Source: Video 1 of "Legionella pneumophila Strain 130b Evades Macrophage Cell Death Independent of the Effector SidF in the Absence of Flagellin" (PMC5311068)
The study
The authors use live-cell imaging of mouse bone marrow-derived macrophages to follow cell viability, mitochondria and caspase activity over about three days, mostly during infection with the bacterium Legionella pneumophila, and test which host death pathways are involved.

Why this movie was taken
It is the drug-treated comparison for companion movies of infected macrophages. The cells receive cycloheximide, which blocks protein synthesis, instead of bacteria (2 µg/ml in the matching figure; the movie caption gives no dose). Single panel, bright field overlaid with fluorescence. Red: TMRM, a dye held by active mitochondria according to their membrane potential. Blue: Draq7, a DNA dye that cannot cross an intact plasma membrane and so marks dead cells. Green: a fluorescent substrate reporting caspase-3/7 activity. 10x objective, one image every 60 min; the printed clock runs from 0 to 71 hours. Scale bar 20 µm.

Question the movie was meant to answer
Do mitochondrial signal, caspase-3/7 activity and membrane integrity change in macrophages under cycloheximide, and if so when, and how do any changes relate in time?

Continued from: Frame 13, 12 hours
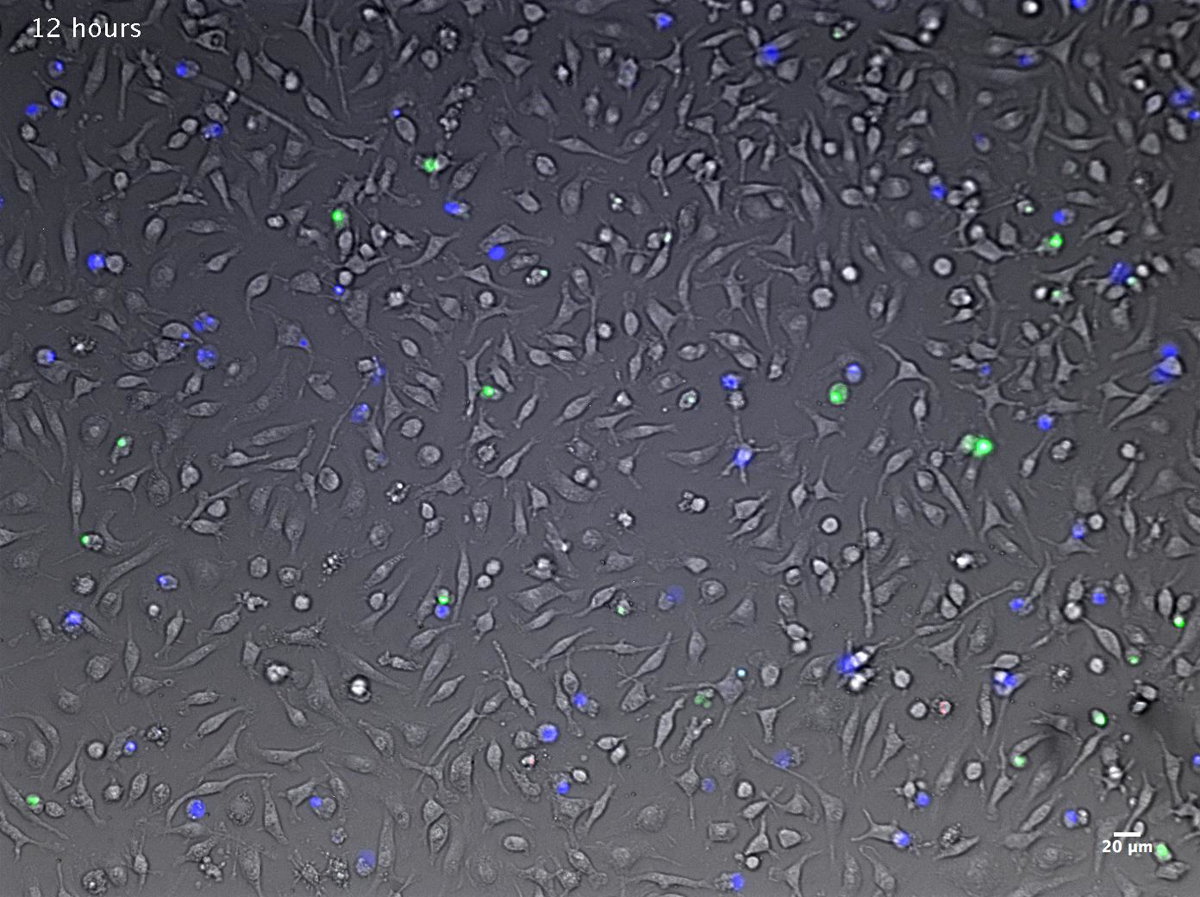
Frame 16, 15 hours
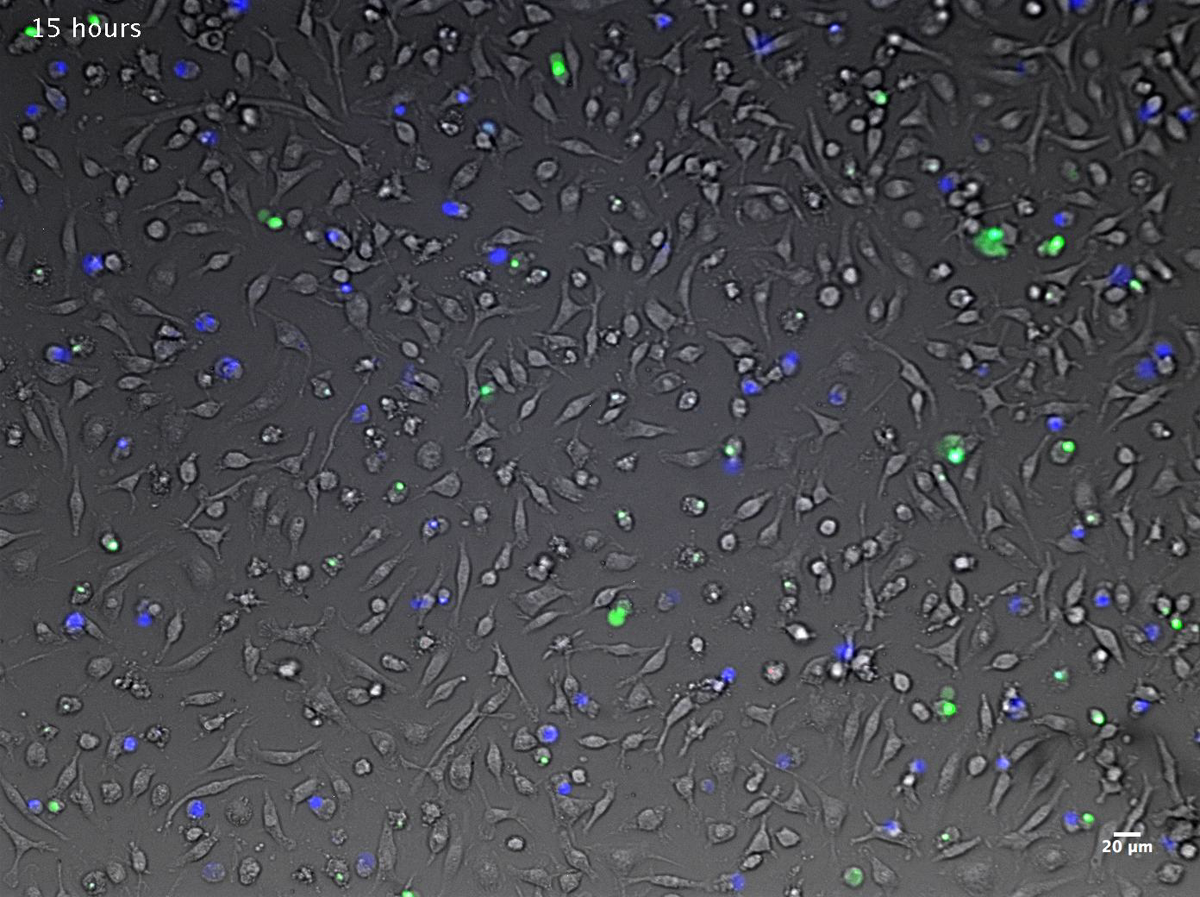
Apoptosis is no longer balanced as it was at 12 hours: macrophages now activate caspase-3/7 faster than their membranes fail. Caspase-positive cells have roughly doubled to nearly forty, many faintly speckled, while Draq7-positive bodies rise only to about 60 or 65. More cells are also knobbly but unmarked, so the pool approaching activation may be growing.

One macrophage gives the clearest mitochondrial timing so far. It showed no visible TMRM while it was contracting at 11 hours, became TMRM-positive as a knobbly cell at 12, lost the signal by 13 and was strongly caspase-positive by 14, still without obvious Draq7 at 15. The second TMRM-positive cell of 12 hours dims by 13 and shows caspase signal at 14 to 15. Focus was steady throughout, so these are real changes in the cells, and the order fits mitochondrial permeabilisation releasing cytochrome c. Another cell was spread at 14 hours and is contracted with new TMRM at 15, so the signal probably marks dye-loaded mitochondria concentrated by contraction, although a brief rise in voltage is also possible.

Membrane failure still varies: a swollen caspase-positive cell became Draq7-positive by 13 hours, whereas another excluded Draq7 throughout. Many macrophages remain spread and unmarked.

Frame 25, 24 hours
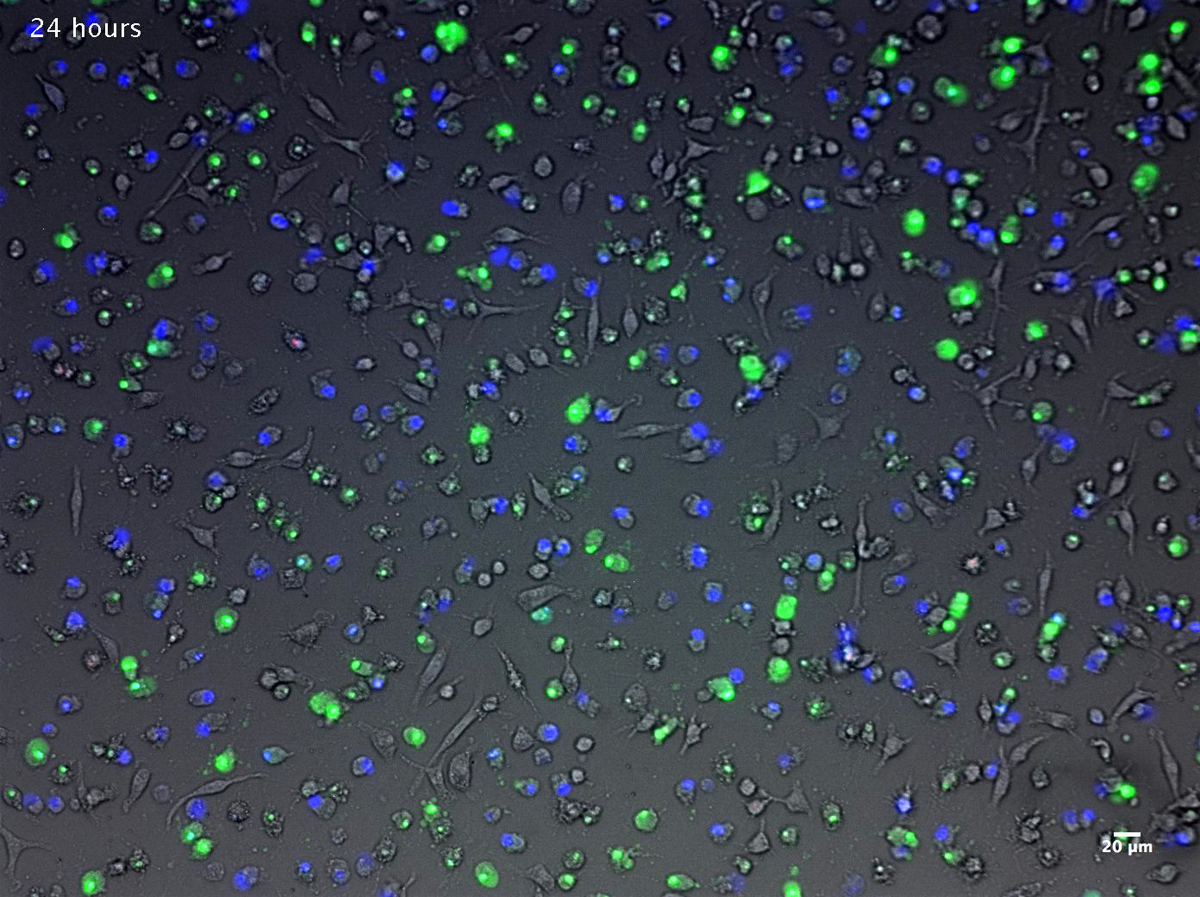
Cycloheximide-associated death has become a population-wide wave: most macrophages are now rounded, blebbed or fragmented, and spread, unmarked cells are a minority. By rough count, 150 to 200 cells or fragments are caspase-3/7-positive and about as many bodies are Draq7-positive. The rise builds through 18 and 20 hours and steepens after that, to about forty new activations an hour. In another mouse myeloid line cycloheximide removes Mcl-1 within two hours but spares Bcl-2 and Bcl-xL, and Bax or Bak is needed for death [PMC5091851]. A wave after a day therefore suggests that other survival proteins buffer Mcl-1 loss here, which is a guess.

Caspase activation still precedes membrane failure. One speckled caspase-positive cell at 15 hours brightened by 18 and was Draq7-positive by 20; another passed through a mixed stage at 18. At least five cells positive by 16 or 17 hours show no clear Draq7 at 24, so the two-to-three-hour average I gave hides much longer cases. Corpses and fragments accumulate, so clearance is not keeping pace.

Spread macrophages now contract and briefly show TMRM. Of at least six TMRM-positive cells at 22 hours, four were spread until 20 or 21; most have lost TMRM by 23 and are caspase-positive by 23 to 24, so mitochondrial failure comes before or with activation. Background haze at 22 to 24 hours, shared with companion movies, makes faint signals uncertain.

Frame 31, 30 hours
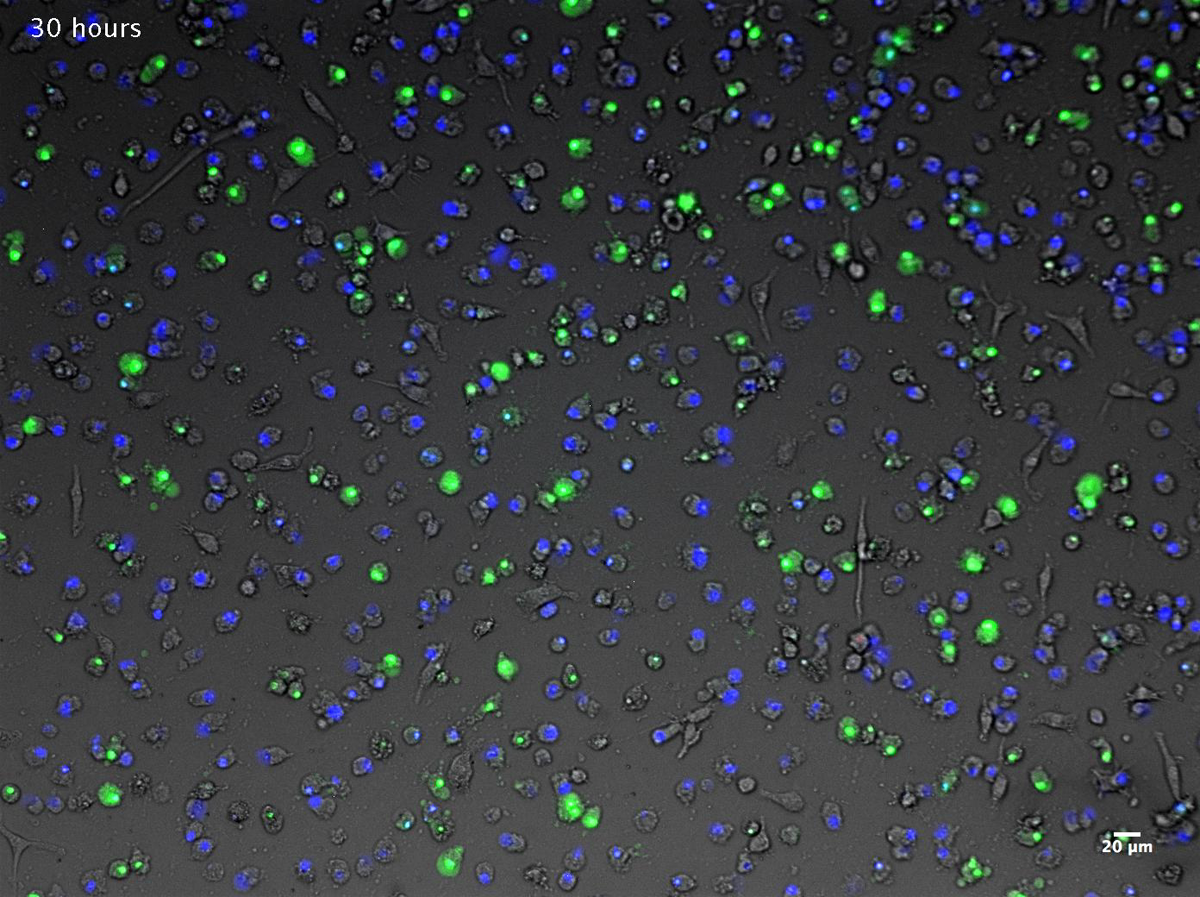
The death wave has passed from recruitment towards completion. By rough count Draq7-positive bodies rise to about 300 and clearly outnumber caspase-3/7-positive macrophages, which peak near 25 hours and then fall to about 150, although clearing background haze removes some faint signal. New activations drop from about forty an hour to about twenty, probably limited by the shrinking pool of living cells, since few spread macrophages remain.

One spread macrophage at 24 hours contracts by 25, shows faint caspase signal by 27 to 28 and is Draq7-positive by 29, so a cell that survived a day of drug can die within five hours. This fits a late, variable decision followed by fairly quick execution. A swollen, caspase-positive cell dims at 26 hours before Draq7 appears at 27, which supports product leakage.

Mitochondrial loss keeps coming first. A knobbly cell holding TMRM at 24 to 25 hours lost it by 26, then became strongly caspase-positive by 29. Another, spread at 24 hours, bleb-covered at 25 and TMRM-positive at 26, shows caspase signal from 27. Not every cell follows suit: one contracts with TMRM at 24 and gains Draq7 by 30 without strong caspase signal. A few spindle-shaped macrophages stay unmarked, and corpses persist uncleared.

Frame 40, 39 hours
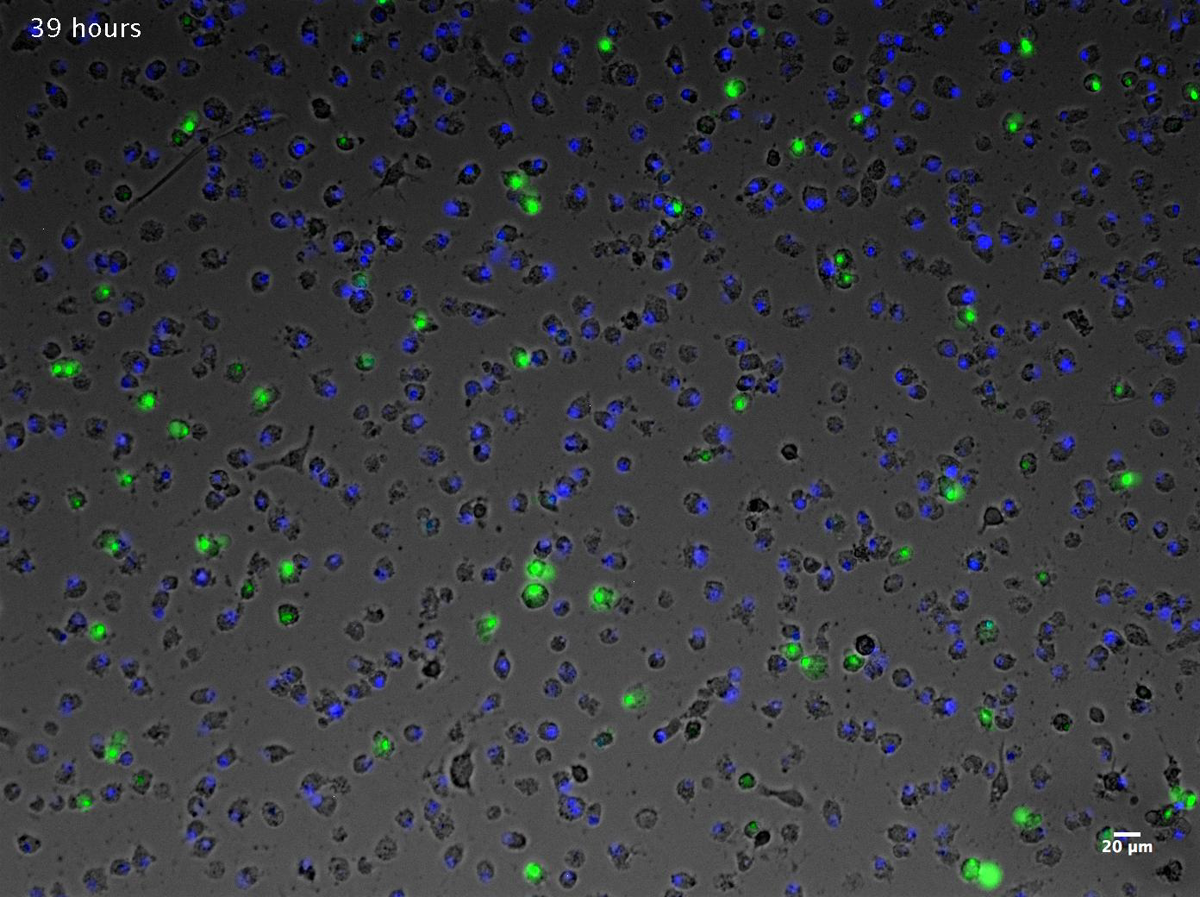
The culture is running out of macrophages still able to enter apoptosis. Strongly caspase-3/7-positive cells stay numerous through about 34 hours, then fall to between fifty and seventy by 39, while Draq7-positive bodies dominate. New activations slow from about twenty an hour to fewer than ten, so leakage and membrane failure outpace them. Most of the fall comes before a focus change at 38 hours, so it is real.

Late survivors still convert. One spindle-shaped macrophage held its form to 34 hours, contracted at 35, showed faint caspase signal at 36, was swollen and bright at 37 and Draq7-positive by 38. Another flat, unmarked cell rounded up between 38 and 39 hours with neither reporter, so loss of spreading can precede detectable caspase activity.

Two knobbly cells gained visible TMRM at 32 hours. One still held it at 33 and was caspase-positive by 34; the other kept it through 34, lost it by 35 and showed faint caspase signal only at 38 to 39. Mitochondrial failure thus comes up to several hours before detectable activation.

One cell carries a large caspase-positive blister from 32 to 39 hours without clear Draq7, and another, first positive at 19 hours, became Draq7-positive only at 31 to 33, so membrane failure can lag by half a day. Very few spread macrophages remain.

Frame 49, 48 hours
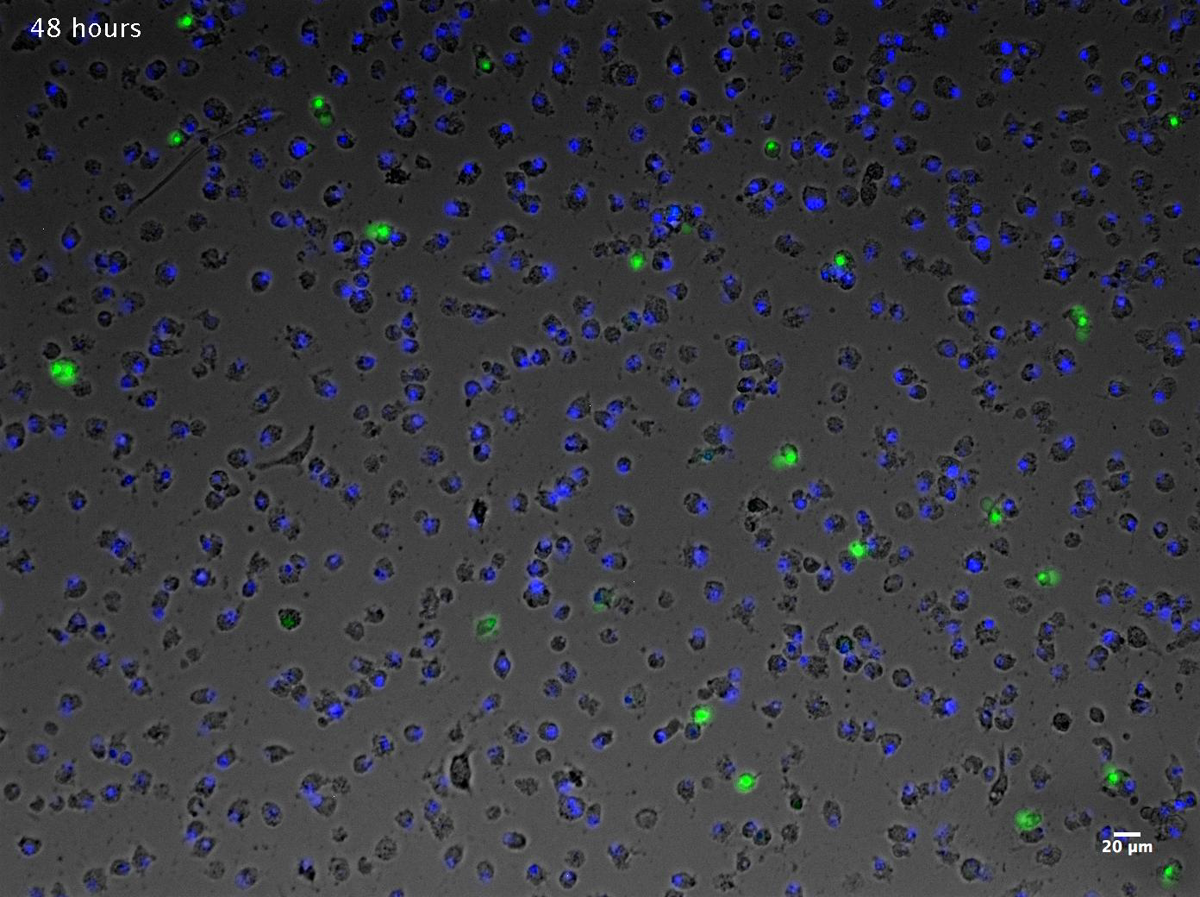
The wave is nearly spent, because few macrophages remain to activate caspases while those already committed are losing membrane integrity. Strongly caspase-3/7-positive cells fall from more than fifty to just over twenty at similar focus, so this decline is real. Draq7-positive bodies dominate and still lie uncleared.

The remaining deaths keep the same order. One contracted, unmarked cell at 39 hours shows faint caspase signal by 42, brightens by 44 to 45, carries both signals at 46 and retains little caspase signal at 48. The cell that rounded up at 39 hours becomes caspase-positive by 43 to 44 and still excludes Draq7 at 48, so rounding can precede detectable activation by hours. A third contracted cell shows TMRM at 40 hours and caspase signal at 42, repeating the mitochondria-first order.

Membrane failure remains variable: two adjacent swollen cells give way to Draq7-stained bodies by 42 hours, whereas a neighbour stays caspase-positive to 45 and becomes mixed by 48. Another fades without obvious Draq7, perhaps through substrate leakage.

An elongated survivor contracted at about 43 hours, but two macrophages, one of them spindle-shaped, stay spread and unmarked. TMRM is not visible in them, but it was not visible in spread cells through most of the movie either, so this does not establish mitochondrial failure.

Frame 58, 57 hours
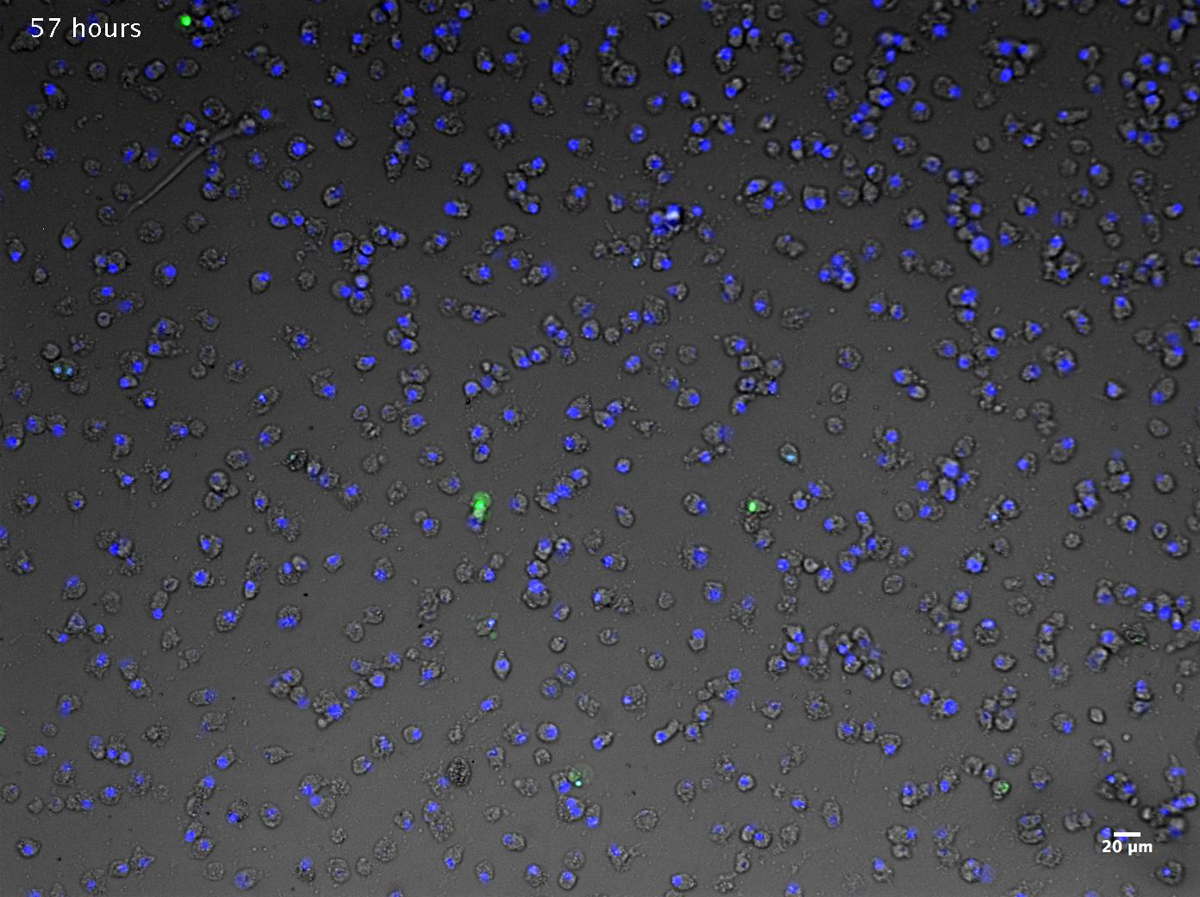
The last spread macrophages now round up and enter apoptosis, leaving almost no living cells to recruit. Caspase-3/7-positive cells fall from just over twenty to eight or nine by 54 hours at similar focus, then to three bright ones and a few faint; a focus change after 55 hours may hide weaker signals.

The spindle-shaped survivor noted at 48 hours is still spread at 51, is a smooth round cell at 52, becomes irregular over the next two hours and shows faint caspase signal by 56. Its loss of adhesion therefore precedes detectable caspase activity. The other spread survivor keeps its processes to 54 hours, begins to contract at 55 and is rounded and knobbly by 56 to 57. A contracted, unmarked cell activates caspases by 50 hours and is swollen and bright at 57. A knobbly cell goes faster: faint at 51, strong at 54, Draq7-marked by 56.

Membrane failure remains variable: a swollen cell with two bright lobes, positive since about 36 hours, stays intense to 54 and becomes mixed only at 56, a lag of about twenty hours. No clear TMRM remains. Some rounded bodies carry neither reporter; they may be anucleate fragments, corpses whose DNA has degraded, or cells that have not yet activated caspases.

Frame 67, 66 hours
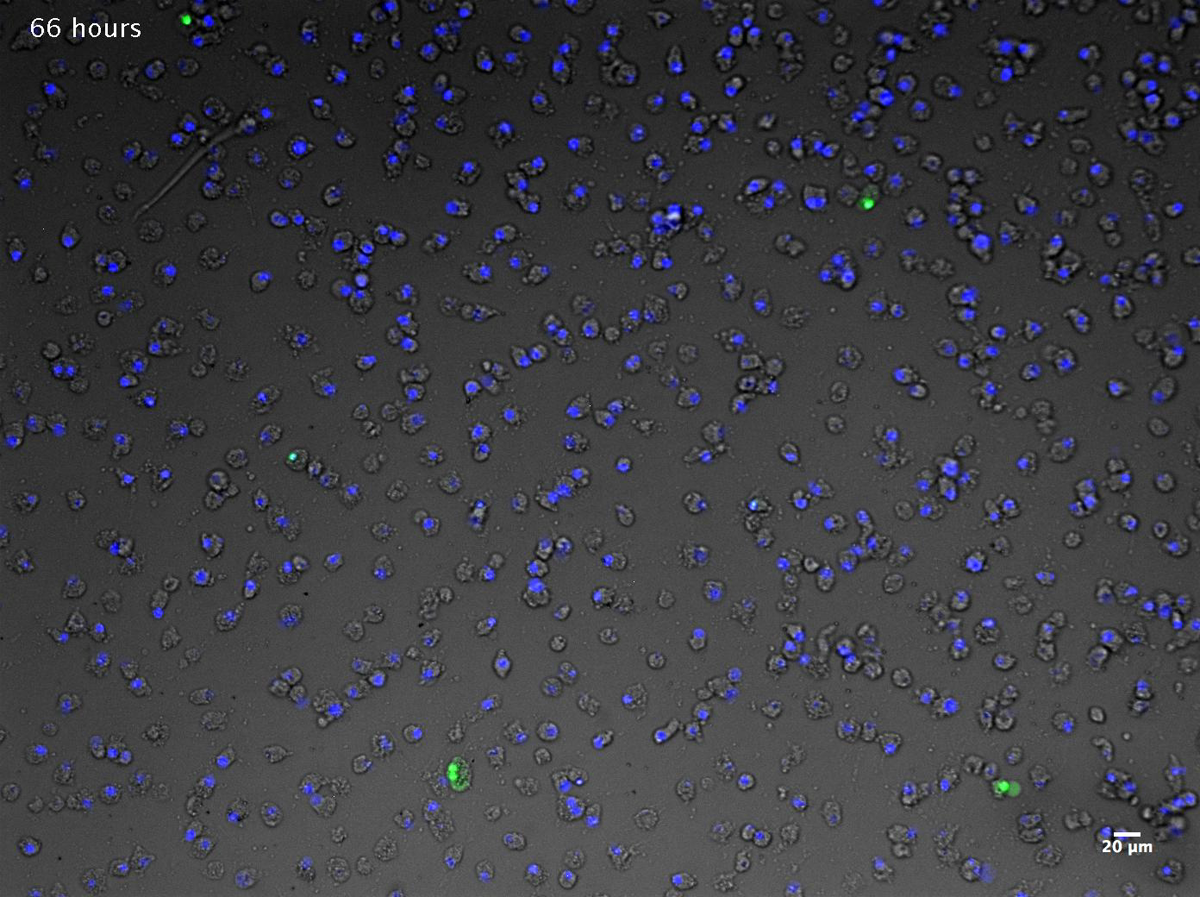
Caspase activation has dwindled to isolated macrophages. By 66 hours only four are strongly caspase-3/7-positive and two more carry mixed signals, among Draq7-stained corpses that stay in place uncleared. Two of the bright cells were unmarked at 57 hours. One is the last spread survivor, which contracted at 55 to 56 hours: it turns faintly positive at 58, is bright by 60 and still excludes Draq7 at 66. The other is faint at 60 and bright by 62. Rounded bodies without either reporter could therefore still be committed cells rather than finished corpses.

Membrane failure again ends the sequence, after variable delays. The large swollen cell shows Draq7 from about 58 hours and has largely lost its caspase signal by 60. A compact cell positive since about 56 hours stays intense to 65, then shows Draq7 with only residual caspase signal at 66, so a long hold ends within an hour. Another has been positive since about 39 to 42 hours and still shows no clear Draq7, extending the longest lag to at least a day. These cells perhaps differ in ATP reserves or in executioners such as gasdermin E. No TMRM or spread macrophage is evident.

